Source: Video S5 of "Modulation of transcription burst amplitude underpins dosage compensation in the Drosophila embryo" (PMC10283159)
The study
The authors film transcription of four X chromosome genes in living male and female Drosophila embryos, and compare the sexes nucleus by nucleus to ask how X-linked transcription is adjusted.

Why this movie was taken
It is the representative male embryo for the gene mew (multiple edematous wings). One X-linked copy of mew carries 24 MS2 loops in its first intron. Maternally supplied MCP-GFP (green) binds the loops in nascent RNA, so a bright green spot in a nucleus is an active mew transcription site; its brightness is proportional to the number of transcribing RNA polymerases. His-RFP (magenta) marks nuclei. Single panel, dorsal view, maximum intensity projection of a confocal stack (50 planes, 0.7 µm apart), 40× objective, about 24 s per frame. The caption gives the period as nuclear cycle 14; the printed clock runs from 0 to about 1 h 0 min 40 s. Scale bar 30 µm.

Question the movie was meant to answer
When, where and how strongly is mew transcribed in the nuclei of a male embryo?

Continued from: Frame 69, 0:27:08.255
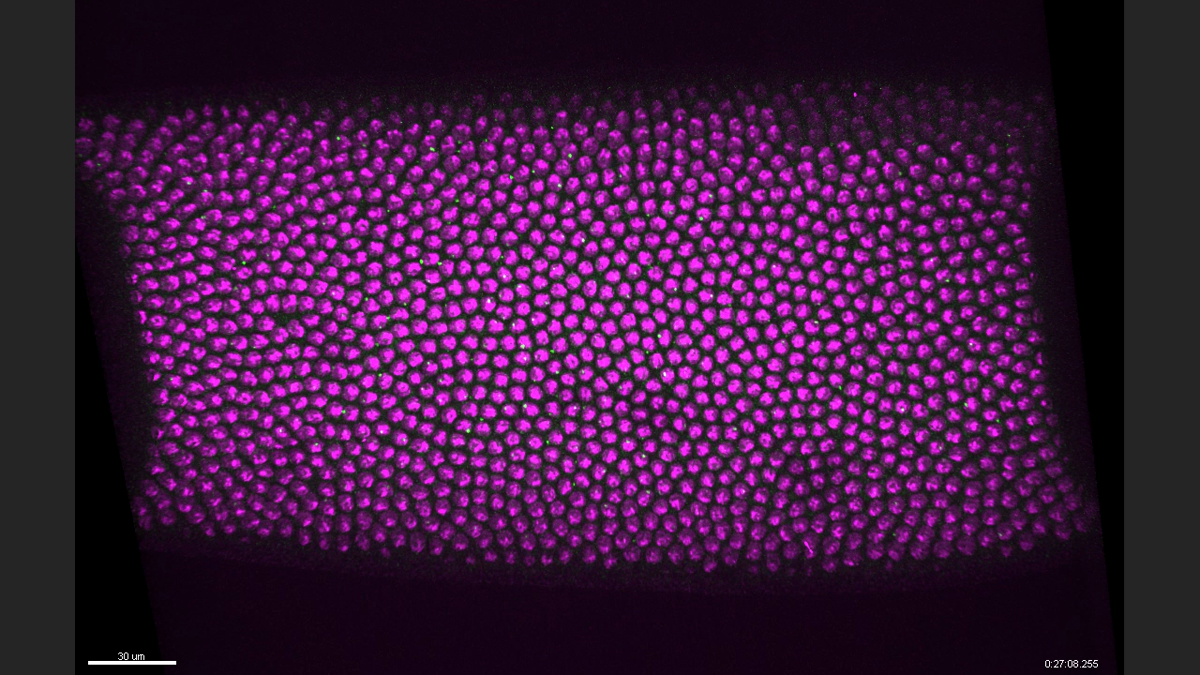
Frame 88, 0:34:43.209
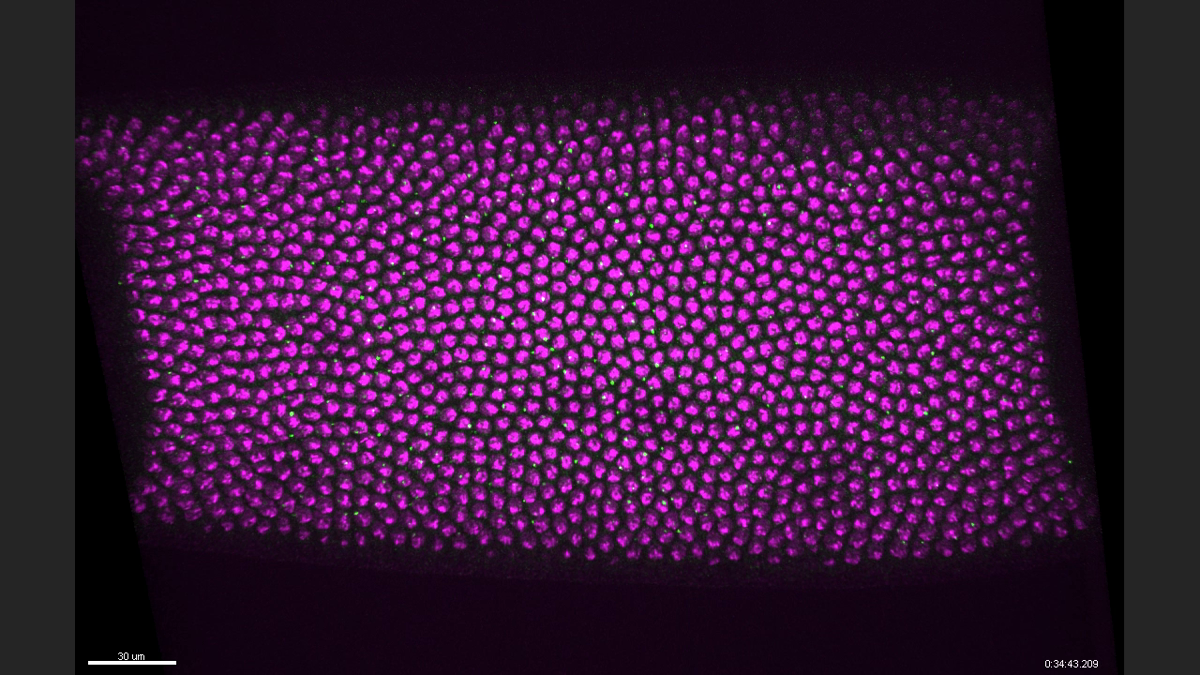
The embryo is recruiting more nuclei into *mew* transcription, and the rise has now levelled off. MCP-GFP spots become steadily more numerous from about 28 minutes, then hold a plateau from about 32 minutes, with about a third of nuclei active at 34:43. Spots fill in among formerly silent neighbours through the middle and the half toward the first end, where just over half of nuclei carry one. They also reach into the flank that had been sparse, while the extreme ends remain thinner. Active nuclei generally show one spot, as expected for one tagged locus.

Output grows mainly because more loci switch on, but typical sites also brighten, so polymerase loading per active locus probably rises too. Spot brightness differs widely even between adjacent nuclei. Many sites persist for several minutes while others fade, probably reflecting bursts of initiation as activators build up. Whether the male X is specially boosted cannot be judged without females.

His-RFP becomes more compact and irregular, with wider dark gaps between nuclei. This probably reflects heterochromatin clustering and nuclei narrowing as they elongate during cellularization. About six in ten spots lie off the brightest clumps, which fits a location in more open chromatin, though projection overlays different depths.

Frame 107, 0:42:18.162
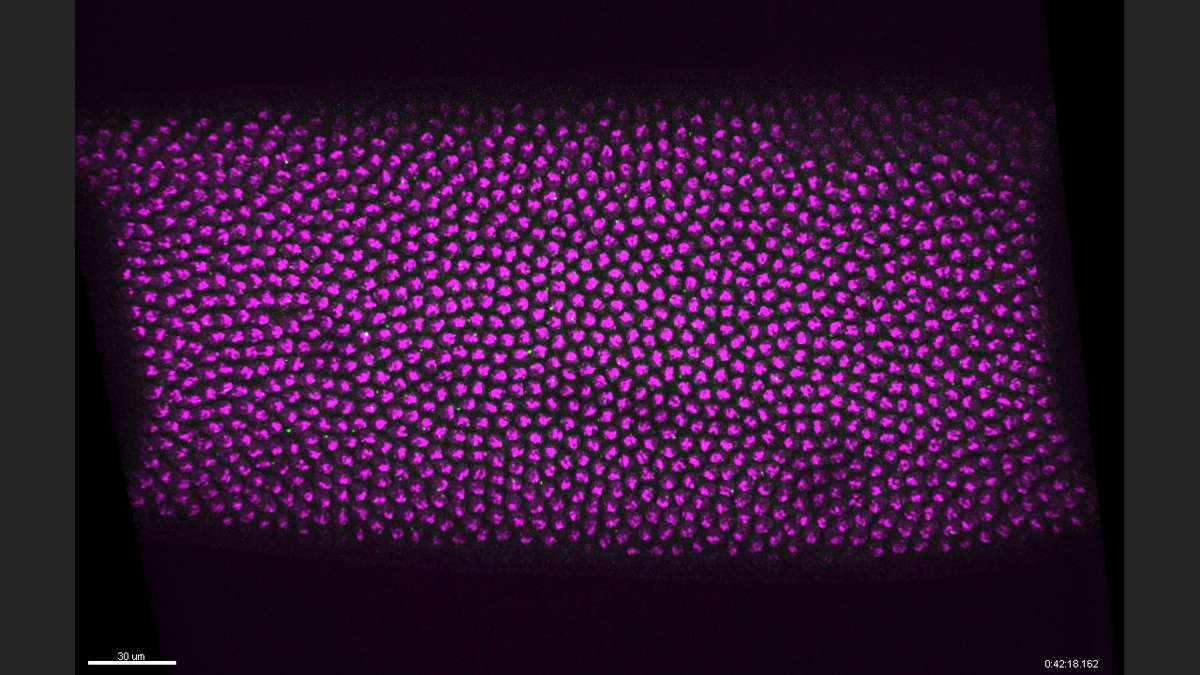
The embryo is now turning *mew* back down across its dorsal surface. MCP-GFP spots stay plentiful until about 36 minutes, halve by about 40, and by 42:18 mark only about one nucleus in seven. Detectable transcription thus peaks near 33 to 35 minutes.

Loss is mainly locus by locus, without a clear travelling front: sites disappear throughout the field while isolated neighbours hold a spot for several minutes, and the remaining spots are somewhat dimmer, so output per locus falls as well. This probably reflects falling initiation, through lost activator input or new repression. The loops lie in the first intron, so each RNA's signal should end with release or intron removal, making spots track recent initiation; faster splicing could also dim them. The unbound MCP-GFP haze drops by only about a tenth and some bright spots survive, which argues against bleaching or exhausted MCP-GFP as the main cause.

No nuclei divide, so mitosis is not the cause. His-RFP instead gathers into brighter, lobed clumps with wider gaps between them, continuing chromatin reorganization and probably nuclear elongation; whether this contributes to silencing is unclear.

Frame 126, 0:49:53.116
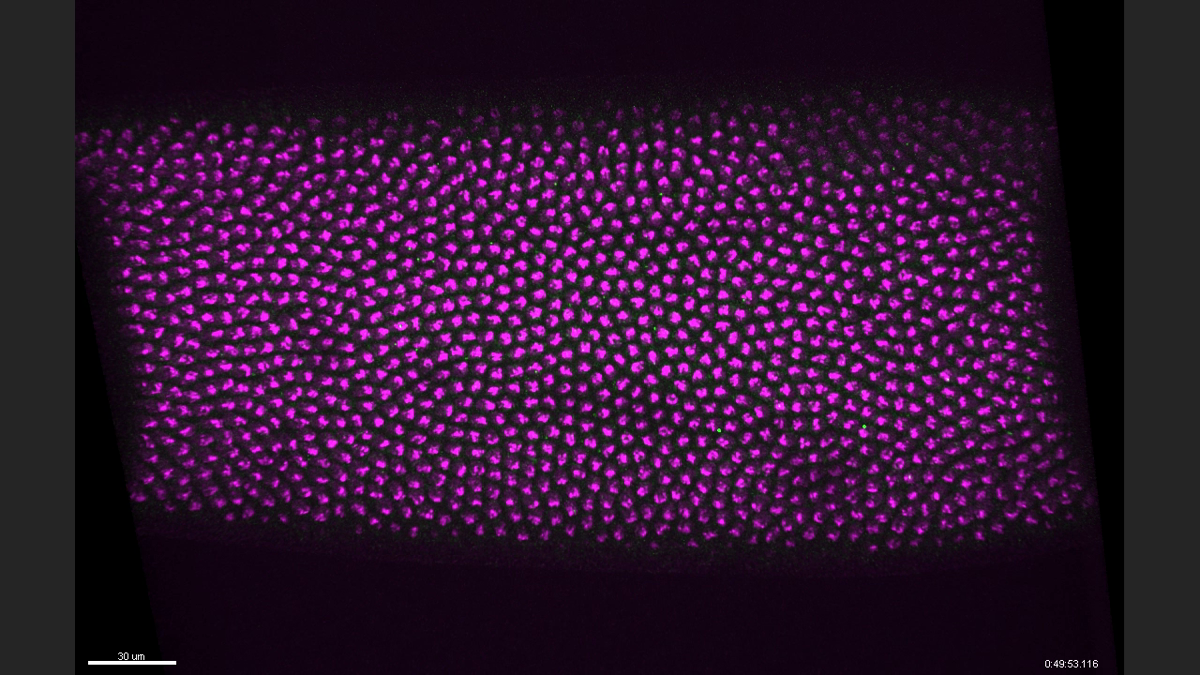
The embryo has brought *mew* down to a low but lasting level across the dorsal surface. The decline slows after 45 minutes and settles with roughly 60 of nearly 1,200 nuclei, about one in twenty, carrying a detectable MCP-GFP spot. These are weaker than at the peak but not all fleeting: about half of the clearer ones stay with the same nucleus for two minutes or more, and some fade and return at the same place. Dozens of sites appear anew during this interval, mostly in the middle. Individual loci can therefore still initiate, probably in occasional bursts, while most are off.

Two bright points near one flank at 49:53 are present in that single frame only and lie between nuclei, so they are probably coat-protein particles.

*mew* expression here is therefore a pulse that stays above half its peak for about 12 minutes and leaves a sparse tail, probably because activators fade or repression sets in.

The nuclei keep their lattice and do not divide. Each shows a lobed His-RFP clump over a dimmer halo. In other work, heterochromatin gathers apically in elongating nuclei, so this is probably that cap seen end-on. No gastrulation movements are evident: the sheet shifts by little more than 1 µm.

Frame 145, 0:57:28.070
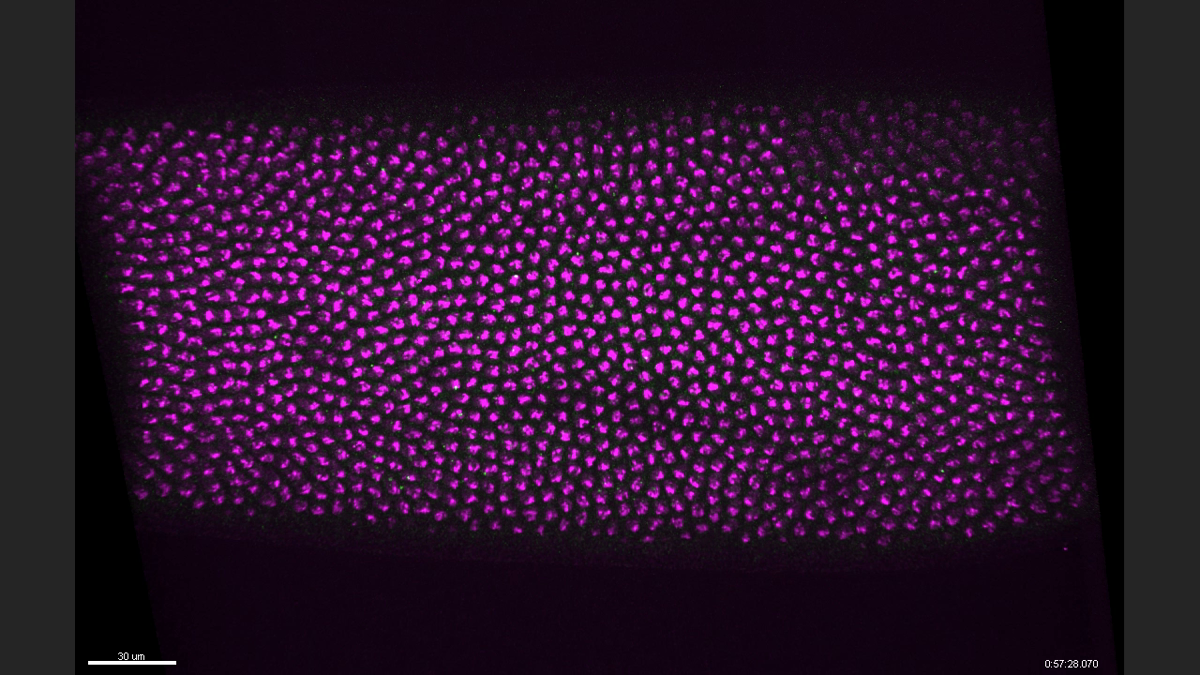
The embryo keeps *mew* low across its dorsal surface, but the tail does not simply die away. Nuclei with a detectable MCP-GFP spot rise slightly, from about one in twenty at 50 minutes to about one in fourteen by 57:28, mainly in the middle. New sites switch on from about 51 minutes and several hold the same place beside one nucleus for 3 to 6 minutes, as transcription sites do. This is a small rebound, far below the earlier peak, and could mean a few loci bursting again under weak activator input or a minority of nuclei beginning a different programme; the frames cannot say which. The bright specks at 53:28 lie outside the embryo.

Most loci have now been silent for over 10 minutes, which suggests a stable loss of activation or new repression, not just a long gap between bursts.

The nuclei neither divide nor lose their lattice, and His-RFP stays in lobed clumps. The sheet has begun to move, however: nuclei at the opposite end slide about 3 µm toward the middle while those at the first end hardly shift, and the nuclei in the middle pack about 5% more densely. About 50 minutes into cycle 14, with cellularization probably nearing completion, this could be the first sign of tissue movement from early gastrulation, although no fold is visible.

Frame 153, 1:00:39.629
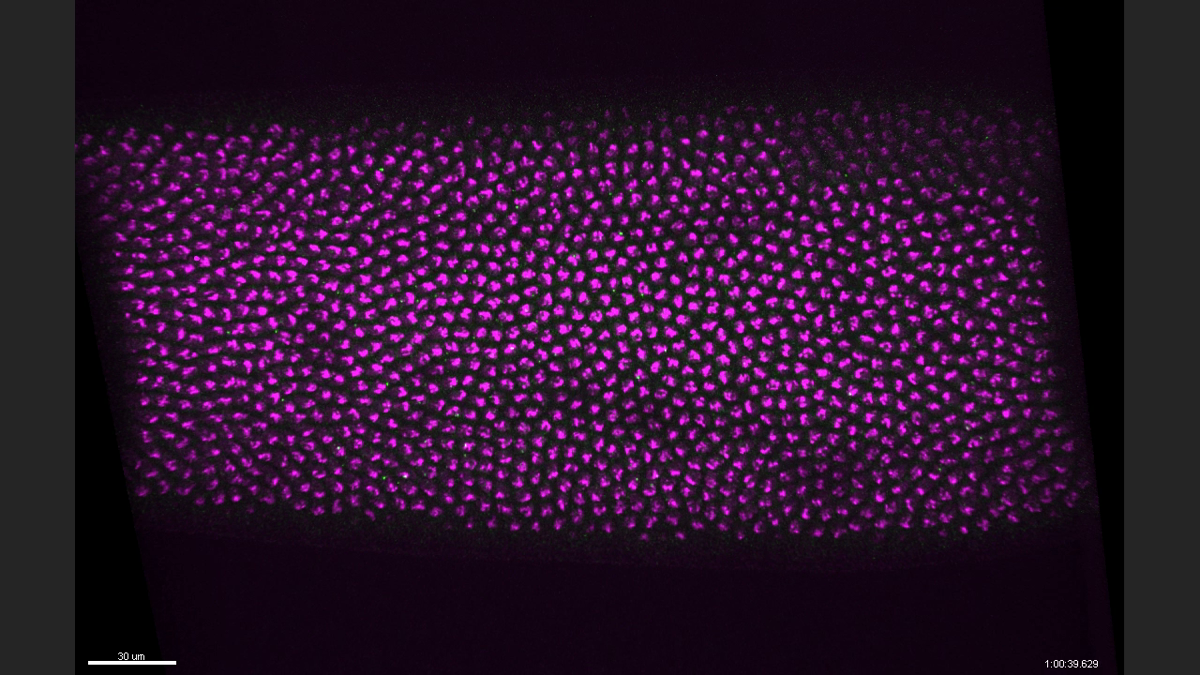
The embryo ends the recording with *mew* in its low tail: about one nucleus in thirteen still carries a weak MCP-GFP spot, most often in the middle, and several have stayed with the same nucleus for 3 minutes or more, so they probably mark loci still initiating. Others fade within about a minute, more like brief bursts or particles. Most late sites lie in nuclei that had been active earlier, so they are probably re-firing loci. The nuclei keep their lattice and lobed His-RFP clumps without dividing, about 53 minutes after the last anaphases. The slide of the opposite end continues, now totalling about 5 µm since 50 minutes, while the first end stays put: probably a slow compression of the dorsal sheet at or near the onset of gastrulation, though no fold enters view.

In this male, *mew* therefore runs as one main pulse in cycle 14: first loci near 19 to 21 minutes on the clock, a peak near 33 to 35, half that by about 40, and a sparse tail from about 46 with a slight late rebound. Active nuclei generally show one spot of variable brightness, as expected for one tagged locus. Whether each locus is upregulated needs matched spot intensities from females.

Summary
The embryo moves from synchronous nuclear division into the long interphase of cycle 14, where zygotic genes can be transcribed at length. It begins in late cycle 13. Mitosis sweeps inward from both ends (0–7 min), probably driven by Cdk1 and then APC/C activity spreading through shared cytoplasm, and roughly doubles nuclear density. The daughter nuclei swing outward toward both ends and recoil inward by several micrometres (7–12 min), swell, loosen their chromatin and settle into a regular lattice (8–20 min). *mew* stays undetected until about 18 min, well after chromatin has begun to decondense.

The first lasting MCP-GFP spots appear at about 19–21 min, some 12–14 minutes after the last anaphases, and become widespread from 24:44. More nuclei join, and typical spots brighten, until a peak at about 33–35 min with roughly a third of nuclei active at once. Spots halve by about 40 min and settle near one nucleus in twenty by 47–50 min; a slight rebound to about one in thirteen follows by 1:00. Activation and shutdown occur locus by locus, probably reflecting stochastic initiation under changing activator or repressor input. Meanwhile, His-RFP gathers into lobed clumps, probably heterochromatin, as nuclei presumably elongate during cellularization. In the last 10 minutes one end of the sheet slides about 5 µm toward the other, possibly an early gastrulation movement.

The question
The movie answers this partly. *When* is clear for this embryo: *mew* runs as one main cycle 14 pulse, shown by near-silence at 19:33, patchy onset at 22:20–27:08, abundant spots at 34:43, sparse ones at 42:18, and a low but persistent tail to 1:00:39. *Where* is partial: active nuclei are densest in the middle and the half toward the first-dividing end (just over half of nuclei there at the peak), with fewer toward the opposite end, at both extremes and along one flank; curvature may hide some edge sites. About six in ten nuclei followed show a site at some time. The view is dorsal and the head end is not identified. *How strongly* is only relative: active nuclei generally show one spot of uneven brightness, brightest near the peak, but polymerase numbers are not measured. One spot per nucleus fits one tagged X but does not prove maleness, since a female with one tagged allele would look the same. One male cannot reveal dosage compensation; that needs matched female intensities. Early compensation need not involve MSL, which is thought to act from about the end of cycle 14 (PMC3035605).

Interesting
1. *mew* onset does not simply follow mitotic age: the earliest-dividing nuclei at the extreme end do not lead, and central nuclei, among the last to divide, are activated more often. Local activator levels or random initiation may dominate. Moderate confidence, because edge sites are harder to detect; track each nucleus from anaphase to its first spot, and compare embryos with altered Zelda or patterning inputs.

2. *mew* falls within minutes, without mitosis or a clear travelling front, yet it is not fully silenced: late sites lasting several minutes keep appearing, mostly in nuclei active earlier. This suggests reduced initiation frequency more than permanent locking. Confidence is high for the decline and the tail, low for the cause; faster intron removal could also dim spots. Test with intronic and exonic RNA FISH, a 3′ MS2 reporter, and repressor-binding assays.

3. His-RFP clumping grows as *mew* rises and then falls, and about six in ten spots lie off the brightest clumps. *mew* may occupy open chromatin, with later reorganization either contributing to silencing or merely coinciding. Low confidence, because projection blurs depth; image HP1 and the *mew* locus in three dimensions, then perturb heterochromatin.

